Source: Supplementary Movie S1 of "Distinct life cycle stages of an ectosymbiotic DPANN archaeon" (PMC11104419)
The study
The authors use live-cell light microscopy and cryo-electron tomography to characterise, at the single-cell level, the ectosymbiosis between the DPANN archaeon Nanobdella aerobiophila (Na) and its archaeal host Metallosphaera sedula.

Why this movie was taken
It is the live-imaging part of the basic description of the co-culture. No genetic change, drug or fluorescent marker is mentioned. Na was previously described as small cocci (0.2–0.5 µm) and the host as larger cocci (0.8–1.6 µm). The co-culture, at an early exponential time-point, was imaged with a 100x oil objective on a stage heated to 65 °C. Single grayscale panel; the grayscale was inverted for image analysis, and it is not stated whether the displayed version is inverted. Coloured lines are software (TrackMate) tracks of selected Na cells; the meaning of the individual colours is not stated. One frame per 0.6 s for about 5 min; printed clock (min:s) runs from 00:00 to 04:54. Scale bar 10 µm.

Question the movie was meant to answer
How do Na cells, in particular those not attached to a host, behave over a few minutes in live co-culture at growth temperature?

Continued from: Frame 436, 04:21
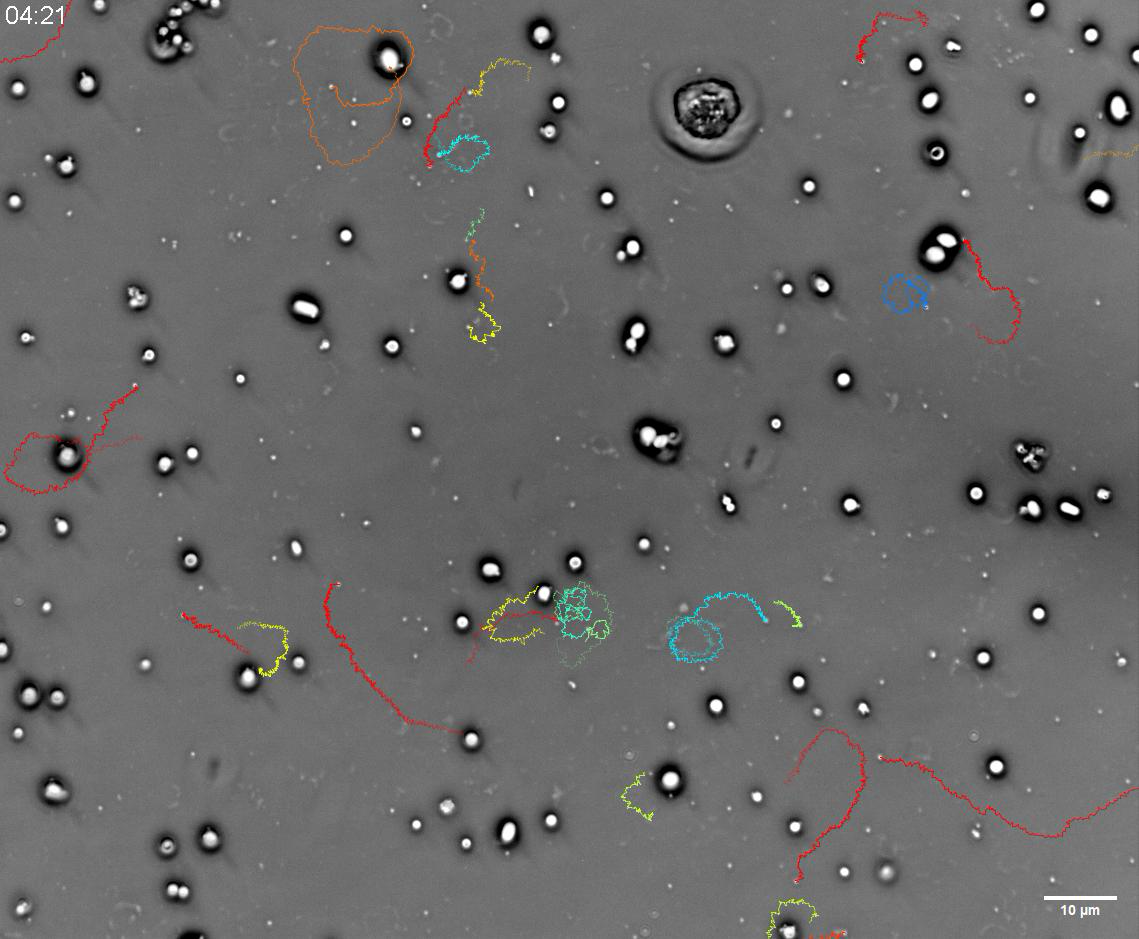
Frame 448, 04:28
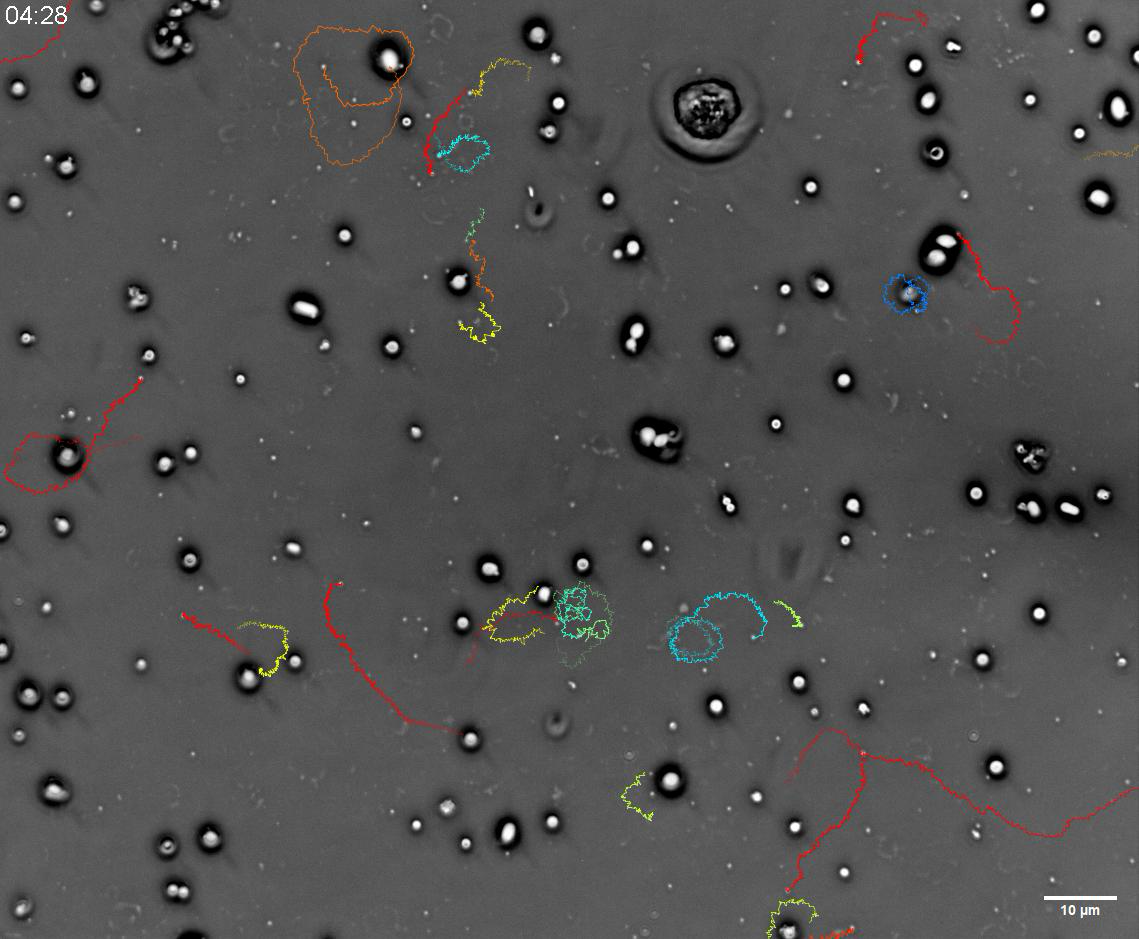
Free Na cells keep crawling, and the one touching the paired host has not left. It stays beside the host for these 7 s and moves about 1 µm further onto the edge. Earlier visitors also crept along host margins before leaving, so this is continued contact, not demonstrated binding.

The former circler reverses its outward course, hooking back over nearly 3 µm toward the side of its old loop. Its escape was therefore only one phase of a path whose curvature changes, perhaps as surface anchors engage and release. The fast Na cell covers about 2.5 µm while curling inside its old loop, slowing to 0.3–0.4 µm/s. The Na cell crossing between hosts reaches another's earlier path without following it, so there is no sign yet of a trail guiding movement.

A suspended host comes into view over the small loops of the Na cell circling near the paired host. Such chance arrivals could bring partners together, but other hosts come and go within a second, so settling is not established.

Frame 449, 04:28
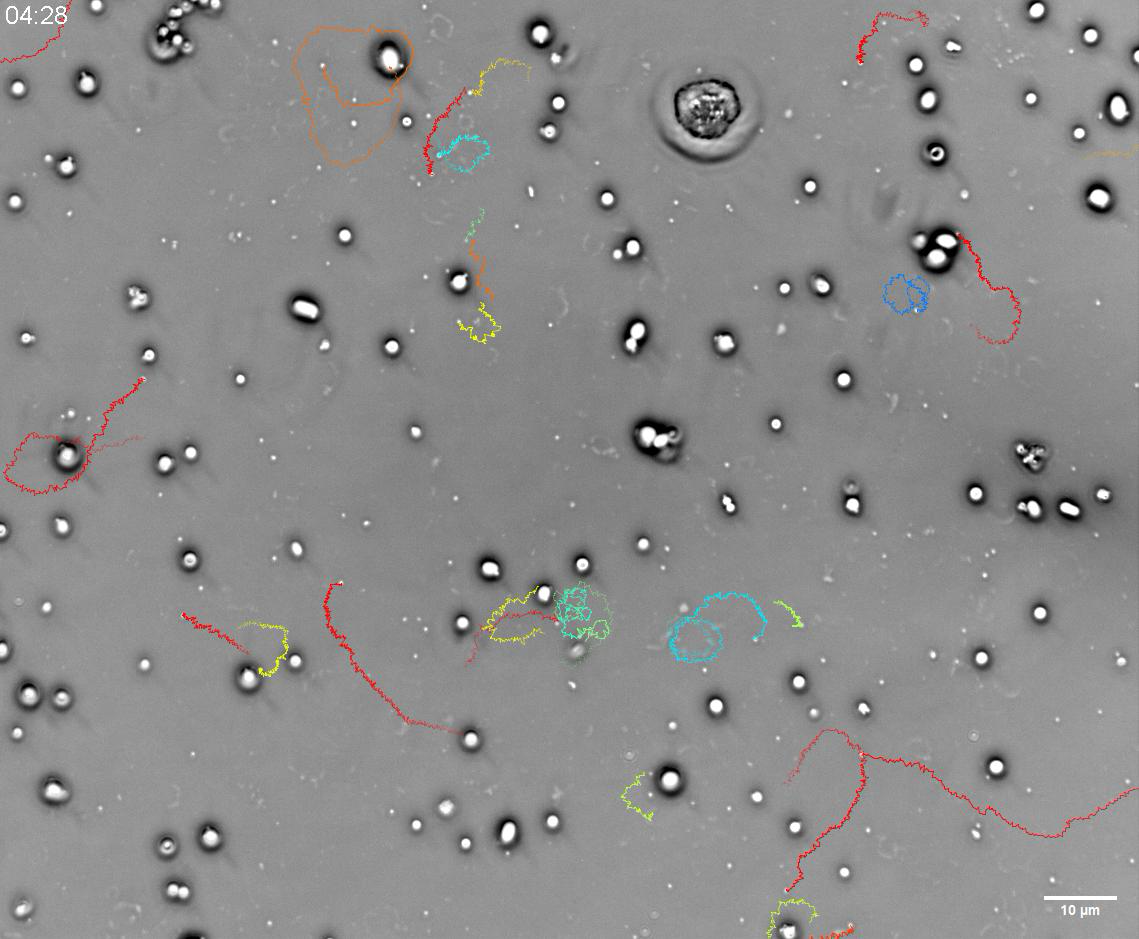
The tracked Na cells make no net progress in this single step of about 0.6 s. The one touching the paired host stays at its edge, which is too brief to add evidence for binding.

The hosts change instead. The one that had appeared over the loops near the paired host is gone, so it had not settled, and the Na cell there still sits on its loop. A host-sized body now lies against the paired host, about 7 µm away, and a small in-focus host vanishes while a blurred one appears about 7 µm off, beside a neighbour. Another blurred body appears about 2 µm from the tight circler, which holds its place.

If these are the same cells, they moved too far for passive diffusion: a 1 µm coccus at 65 °C should cover only 1–2 µm in this time. Exchange of different cells through the focal plane is the simplest explanation. Convection is another: in a similar heated-chamber assay, loosely held cells of a related archaeon were rolled over long distances by convection flows (PMC11178785). Active swimming is also possible.

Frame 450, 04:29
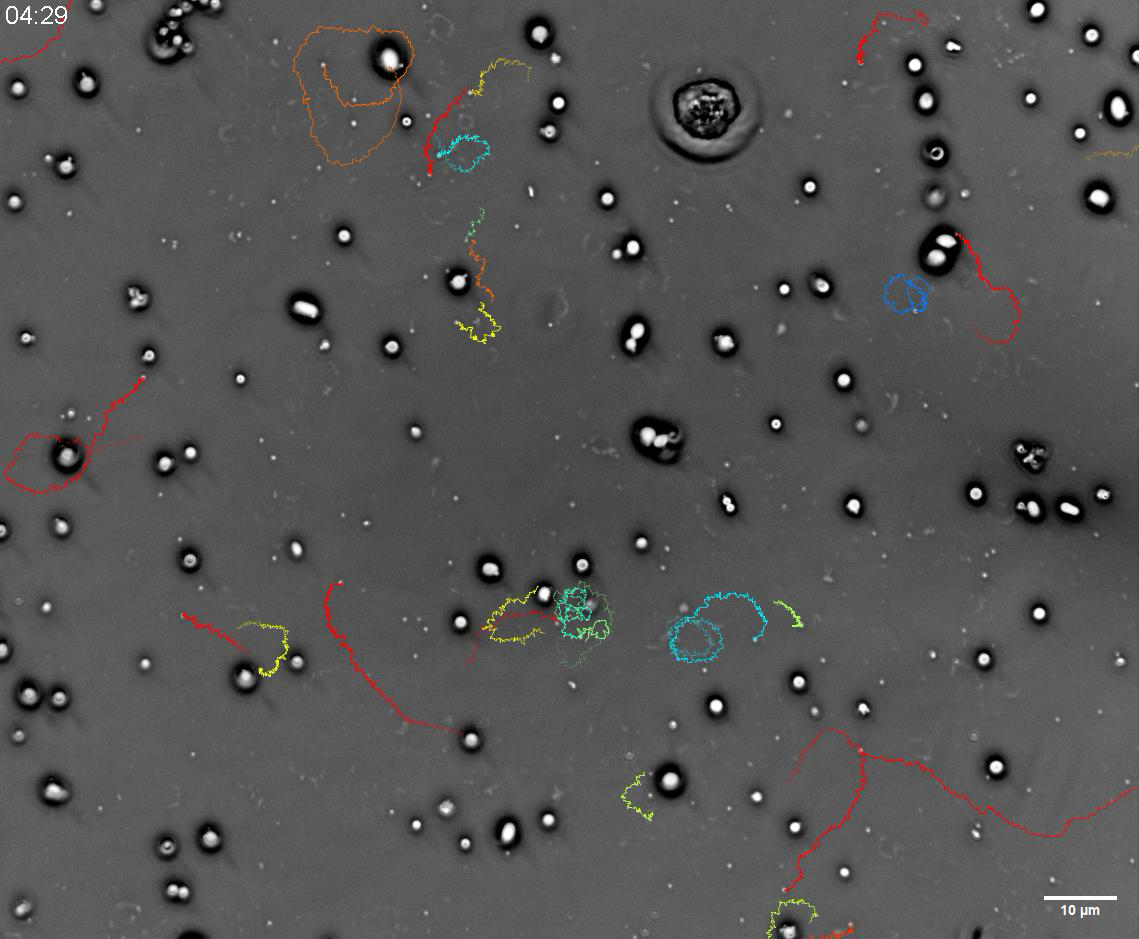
The tracked Na cells again make no net progress in one step, and the one touching the paired host remains at its edge, so the evidence for binding is unchanged.

Loosely suspended hosts continue to turn over around them. The host-sized body beside the paired host is gone, so contact between hosts need not hold either, while a blurred body appears about 6–7 µm away, between the pair and a neighbour. Another blurred body beside a lower host vanishes as one appears about 9 µm off. A blurred body now lies over part of the tight circler's old track, some 4–5 µm from where that Na cell currently is, so it cannot test how firmly the cell is held.

If these were the same cells, each jump would again exceed the 1–2 µm expected from diffusion. Different cells crossing the focal plane remain the simplest explanation. Swimming is possible, since other Sulfolobales swim with archaella, but consecutive positions of one cell would be needed to show it.

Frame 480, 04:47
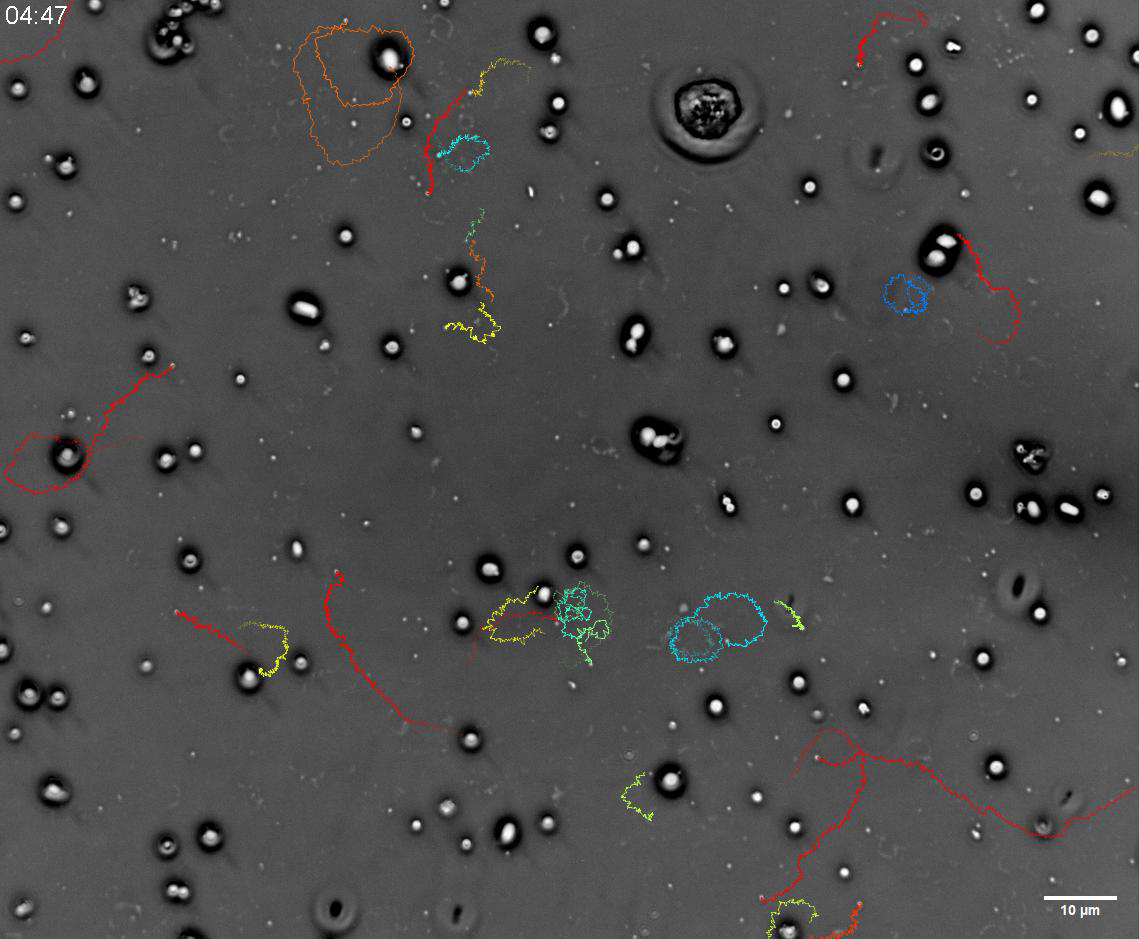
An Na cell now appears to move over a host's surface. The one that reached the paired host is lost as a separate dot at about 04:30, when it merges with the bright rim. From then a knob of its size, absent from that rim before it arrived, slides along the host's upper margin by about 1.5 µm in some 15 s, roughly 0.1 µm/s. If the knob is that cell, it follows the host's curved outline instead of carrying straight on, which favours adhesion to the host, though crawling on the glass around it is not excluded.

Other free Na cells keep switching between looping and travelling. The tight circler breaks out, running about 4 µm beyond its orbit, while the former circler does the opposite: it hooks another 4 µm back to the margin of its old loop, almost closing a second, larger one beside it. Path curvature therefore changes without host contact, probably as surface anchors or the unseen motor engage differently.

The fast Na cell covers 7–8 µm (about 0.4 µm/s), still turning in the same sense, and rejoins its earlier path. The symbiont that left the other large host passes a small host and reaches about 19 µm from its old one. The Na cell crossing between hosts crawls 6 µm across another's path without following it, further evidence against trail guidance.

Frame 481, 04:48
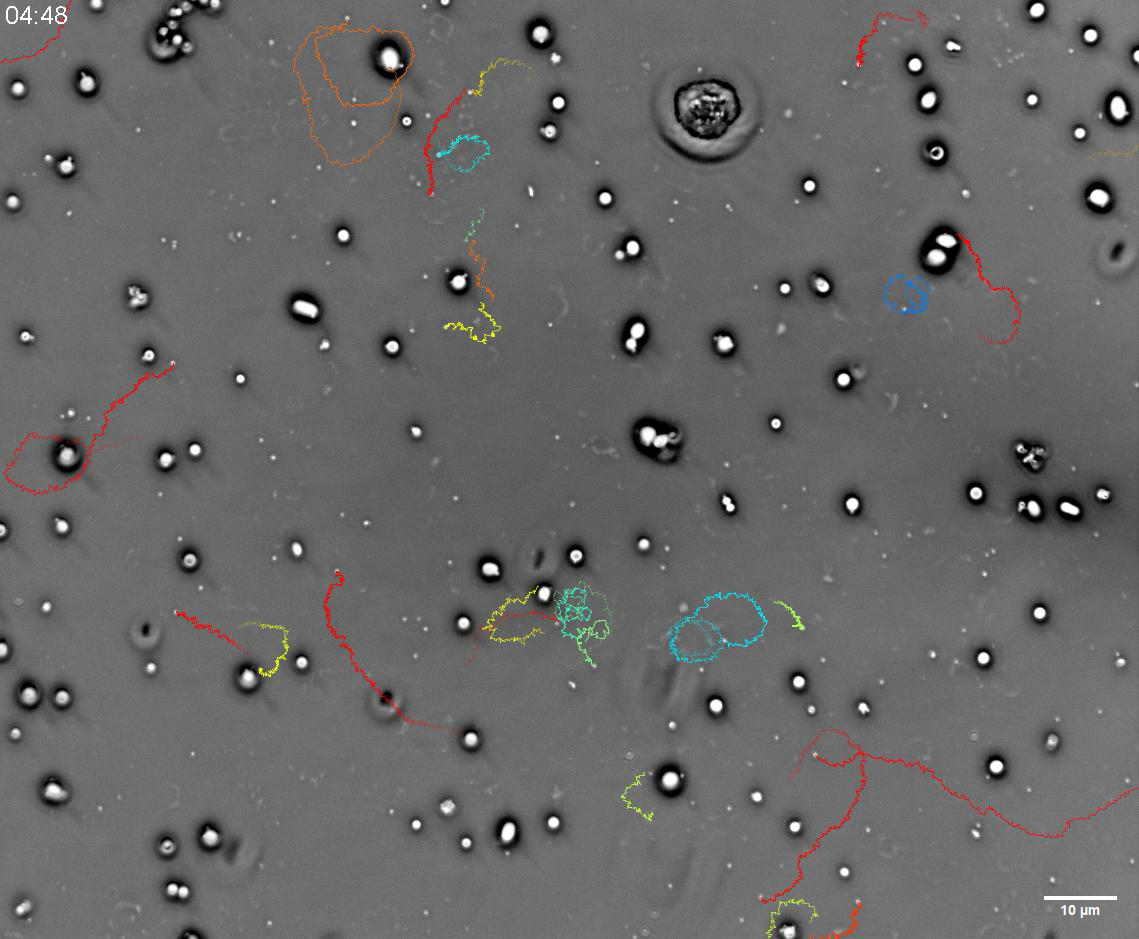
Free Na cells make no net progress beyond jitter in this second, and no attachment or departure is visible. The knob on the paired host is still on its upper margin, which over so short a time adds little evidence for binding, and the tight circler that broke out remains at the end of its new outward stretch.

The suspended population turns over instead. Several defocused bodies vanish and others appear elsewhere, one of them over the long path of an Na cell that is already about 19 µm further on. A recorded track cannot be displaced, so only a passage over an Na cell's current position would test whether it is held at the glass. Faint smears near the double-looping cell could be hosts moving during the exposure or simply far from focus, so they don't establish swimming. In-focus hosts shift by up to about 1 µm, as loosely tethered cells would.

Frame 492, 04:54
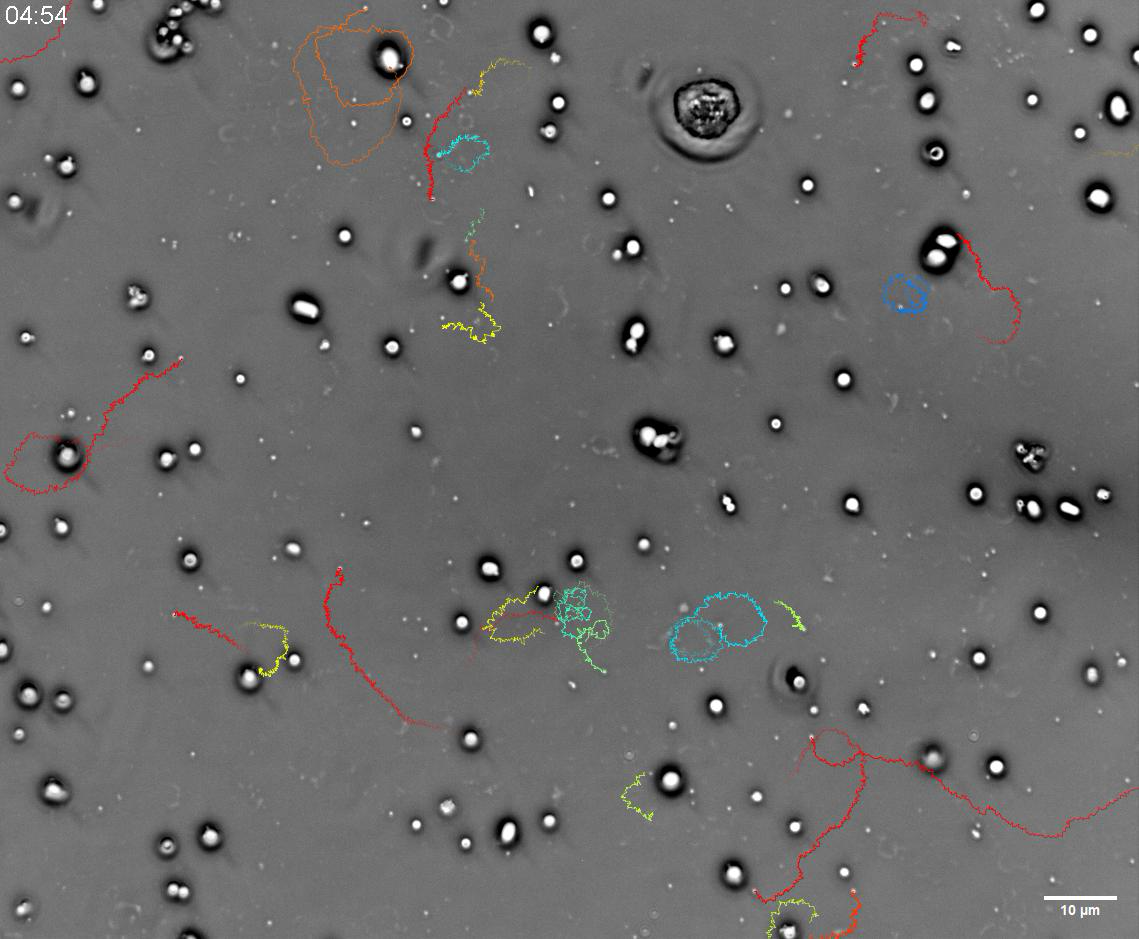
Free Na cells end the movie still crawling. The fast one leaves the margin of its old loop and runs about 3 µm outward at roughly 0.5 µm/s, so its looping too was a phase. The former tight circler adds nearly 2 µm to its escape, and the symbiont that left the other large host gains about 1.5 µm. The Na cell that crossed another's path hooks back about 2.5 µm to meet that path again; the ring there is two cells' tracks, so it is not a lap. The double-looping cell adds about 2.4 µm, following the margin of its old loop and bringing its second one nearer to closing.

On the paired host the knob creeps a little further along the upper margin. If it is the arriving Na cell, it has now been on this host for about 33 s and has worked its way along the rim by about 2 µm. Earlier visitors also moved along rims before leaving, so this is the best candidate for binding, not proof.

A suspended host arrives about 3 µm from another crawler, so encounters depend on both partners. Overall, slow, persistent, independently curving paths support active motility at the surface, probably filament-driven, with no consistent homing to hosts.

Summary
Nanobdella (Na) cells probably depend on *Metallosphaera* hosts for metabolites, as known DPANN archaea with reduced genomes do, so an unattached Na cell must find a host. At the start (00:00) many Na-sized dots lie away from hosts, and others sit on host rims as small knobs. By 00:29 some free ones creep over the glass at about 0.1–0.4 µm/s while most neighbouring dots stay put. Their paths are straight, curved or looping: one completes a lap by 01:43, breaks out by 03:26, then almost closes a larger loop by 04:47. One Na cell that had sat on a large host since the first frame comes off at about 02:03 and crawls away at about 0.6 µm/s, returns by 03:54 and leaves again by 04:21; a second knob on that host stays. Another passes a host at about 00:54–01:13, returns by 03:13 and departs after 03:36. Three visitors merge with a host's rim and are not seen to leave (two by about 03:32, one at about 04:30). Hosts are loosely held or suspended, and cross the focal plane within seconds. Slow, persistent, independent paths point to active movement by Na cells at the surface, probably driven by filaments too thin to see. No visit is proven to become stable attachment.

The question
Partly answered. Some unattached Na cells travel for minutes along or near the glass, but most Na-sized dots barely move: of about 190 bright dots followed for at least 20 s and up to about 36 s from the start, nine in ten shift by about 0.5 µm or less. Some of these may be debris. The tracks at 01:43, 03:26, 04:28 and 04:54 show sustained runs, turns and loops in different directions, which flow, stage drift or free diffusion explains poorly. Active motility is therefore well supported. Free cells also arise by detachment, as at 02:03. The cells come to host edges and leave, with no consistent homing, so encounters could be chance. The movie does not show the motor, whether Na also swim in the bulk, or whether any contact becomes binding. The best candidate is at the paired host, where an arriving cell appears to stay about 33 s to 04:54 while a knob slides along the rim. Cell identity rests on size alone.

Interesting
Na cells switch between looping and travelling, curling in both senses (02:21, 03:26, 04:47). Twitching *Sulfolobus acidocaldarius*, pulled by pili retracting at about 0.3 µm/s, makes a saltatory random walk averaging only 5.7 µm in 5 min (PMC11178785); several Na cells here go much further and more smoothly. Archaellum-like filaments have been reported on Na, although one earlier study saw no motility in unattached cells (cited in PMC11420986). Pili and archaella are therefore both possible. I am confident of the switching, much less of the cause. Imaging labelled filaments during tracking, or blocking each kind, would test it.

Na cells come to hosts repeatedly and often leave (00:54–01:43, 03:13–03:54, 03:54–04:21), yet one cell held for two minutes before leaving and another knob stayed throughout. Capture may need a particular host state, site or adhesin. I am confident of the departures, but a cell beside a host may have touched only the glass. Fluorescently labelled partners imaged in three dimensions, with receptive and non-host species, could measure binding per contact.

Na cells keep crawling for minutes away from hosts; the early leaver is about 17 µm away by 02:21. If the motion is active, they carry stored energy or make some themselves. The fast cell slows from about 0.6 to 0.4 µm/s by 03:13 but does not decline steadily afterwards, so exhaustion is speculative. Tracking isolated Na for hours, with ATP measurements or energy inhibitors, would test this.

